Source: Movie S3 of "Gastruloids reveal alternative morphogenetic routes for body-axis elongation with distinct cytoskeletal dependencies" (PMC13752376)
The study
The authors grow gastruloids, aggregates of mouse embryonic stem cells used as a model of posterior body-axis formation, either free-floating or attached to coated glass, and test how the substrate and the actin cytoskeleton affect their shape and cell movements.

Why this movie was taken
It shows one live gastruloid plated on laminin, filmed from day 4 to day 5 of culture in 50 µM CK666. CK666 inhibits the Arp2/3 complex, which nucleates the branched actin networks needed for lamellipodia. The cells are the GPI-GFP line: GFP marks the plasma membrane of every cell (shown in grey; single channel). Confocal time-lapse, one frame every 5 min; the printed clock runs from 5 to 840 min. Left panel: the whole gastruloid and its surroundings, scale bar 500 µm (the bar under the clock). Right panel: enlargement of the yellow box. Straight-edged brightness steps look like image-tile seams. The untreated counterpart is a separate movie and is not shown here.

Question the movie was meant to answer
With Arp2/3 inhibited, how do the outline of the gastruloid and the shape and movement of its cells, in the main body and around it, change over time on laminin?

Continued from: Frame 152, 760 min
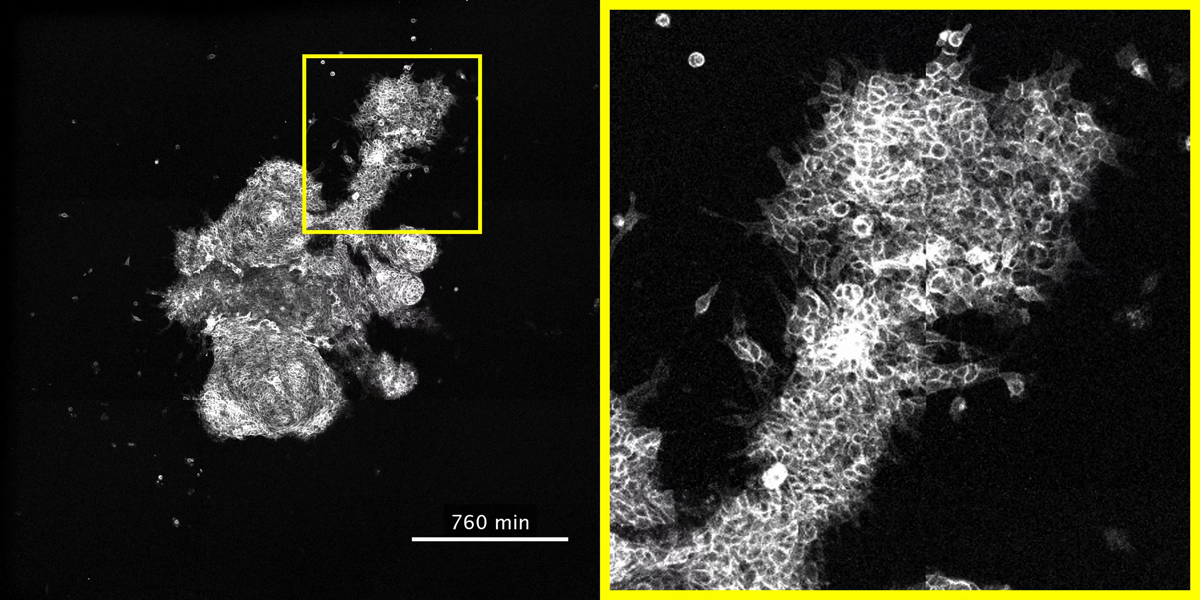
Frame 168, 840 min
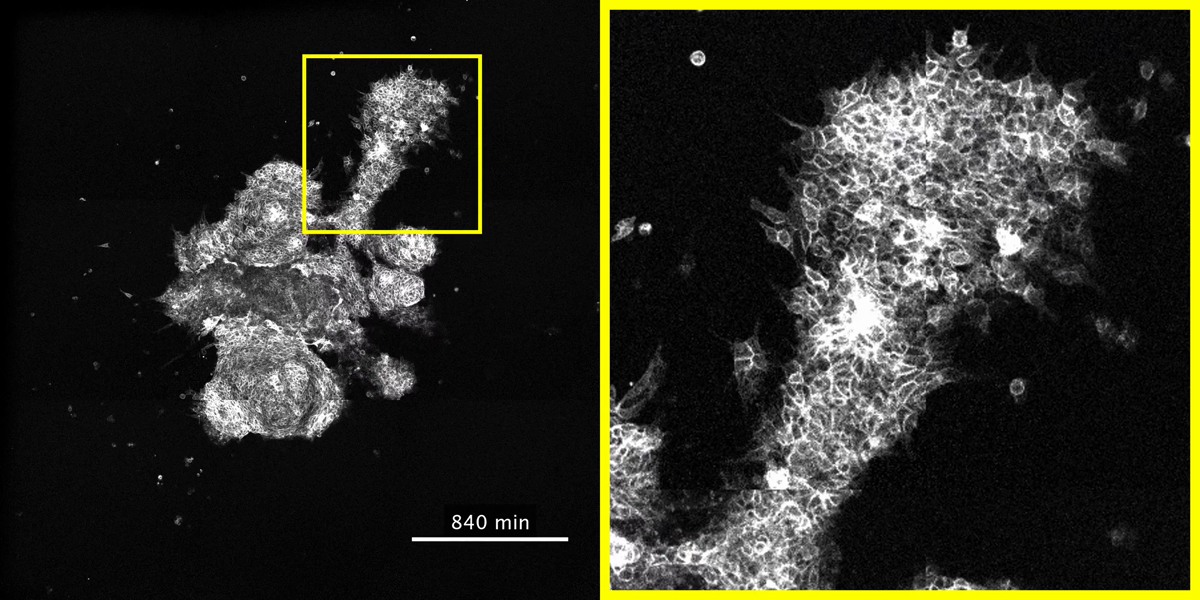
With Arp2/3 inhibited, the tongue's front stops gaining ground in this last interval, although cells inside still drift outward at 0.1-0.25 µm/min. The head pushes its outer shoulder out until about 800 min, then draws it back and fills the frontal notch, forming a smoother dome. The tip chain shortens to a bright, rounded end cell. The pointed outer file collapses into a broad, spiky wedge by 785 min; its docked end cell lets go at about 765 min, stretches briefly and rounds up nearby. The neck hardly narrows further.

Division continues: at the inner flank, the cell that had approached rounds up by 785–800 min, is a bright ring at 805–810 min and splits into a doublet at 815 min, a division the authors also mark; elongated cells occupy that flank by 840 min. Within the head, several bright rounded cells gather into a persistent clump, suggesting piled-up or dying cells rather than mitosis.

Over nearly 14 h, single cells stayed motile, though more of them ended up round. The tongue lengthened by about 160 µm in bursts while its edge cycled between pulling and recoil, and its stalk cells streamed outward throughout. The body did the opposite, losing about 15% of its area as its lobes rounded and separated.

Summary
This gastruloid elongates at one tongue while the rest of it draws in. Cell-cell adhesion and, probably, myosin contraction round the body, while edge cells pull outward on laminin. CK666 should remove most branched actin, leaving linear actin bundles. At 5 min the body was broad, with one tongue and scattered spindle-shaped or branched cells. From then on, cells in the stalk streamed outward at about 0.2–0.4 µm/min. The tongue's front gained roughly 160 µm, about 0.2 µm/min, mainly in bursts (290–385, 465–545 and 695–760 min), and stopped after 760 min. Its stalk slimmed and its head grew. At the edge, pulling and recoil alternated: a chain broke off at about 320–335 min, and a tip chain extended by 695 min and shortened by 840 min. Meanwhile the body lost about 15% of its area, and its lobes became nearly separate around a dim middle zone. Lone cells moved at up to about 2 µm/min, and one rejoined the tissue at 655 min. Division continued: the authors mark 87 divisions in this same tongue.

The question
The movie answers this largely. The outline becomes lobed and furrowed (5, 290, 840 min) with one slowly lengthening tongue. Tongue cells stay packed and move outward together; edge cells make mostly spikes and blunt lobes (290, 465, 695 min), with some broader, faint margins. Surrounding cells crawl, stretch and increasingly round up. In the body, cells of the two large lobes drift only about 0.05 µm/min, away from the zone between them.

In the authors' untreated movie, a tip advances at a similar 0.2 µm/min, but the whole outline spreads by about 7%, against a loss of about 11% here, and lone cells stay elongated. So branched actin at normal levels seems unnecessary for tongue elongation, and its loss may favour compaction. Free-floating gastruloid shapes fit convergent extension by crawling and differential adhesion (PMC10866519), and Arp3-depleted fibroblasts keep near-normal random speed on filopodia while losing direction (PMC7882613). One gastruloid per condition, different starting sizes, an unmeasured degree of inhibition and a membrane marker leave mechanism and variability open.

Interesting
1. *Bright focus in the stalk.* Cells converge radially on one bright spot that travels about 125 µm outward between 390 and 840 min, at the stalk's own speed, nearly 0.3 µm/min. It behaves as one structure carried by the tissue, perhaps a rosette or a pile of cells. The motion is clear; its identity is uncertain. Test: z-stacks, ZO-1 and cleaved caspase-3 staining.

2. *Whorls in the lobes.* Concentric cell patterns in the large lobes sharpen by 840 min, but the lobes show no net turning above about 1° per hour. They are more likely circumferentially aligned cells or a dome cut in optical section. Test: 3D imaging, orientation mapping and staining of the bright lines that border the lobes.

3. *Rounder lone cells.* Near the tongue, about 16% of escaped cells are round in the first 80 min and about half in the last; in the untreated movie the share stays near 15–23%. They may be losing adhesion or dying, though some re-spread, and turnover through the field could contribute. Confidence is moderate. Test: death dye, integrin staining and drug washout.

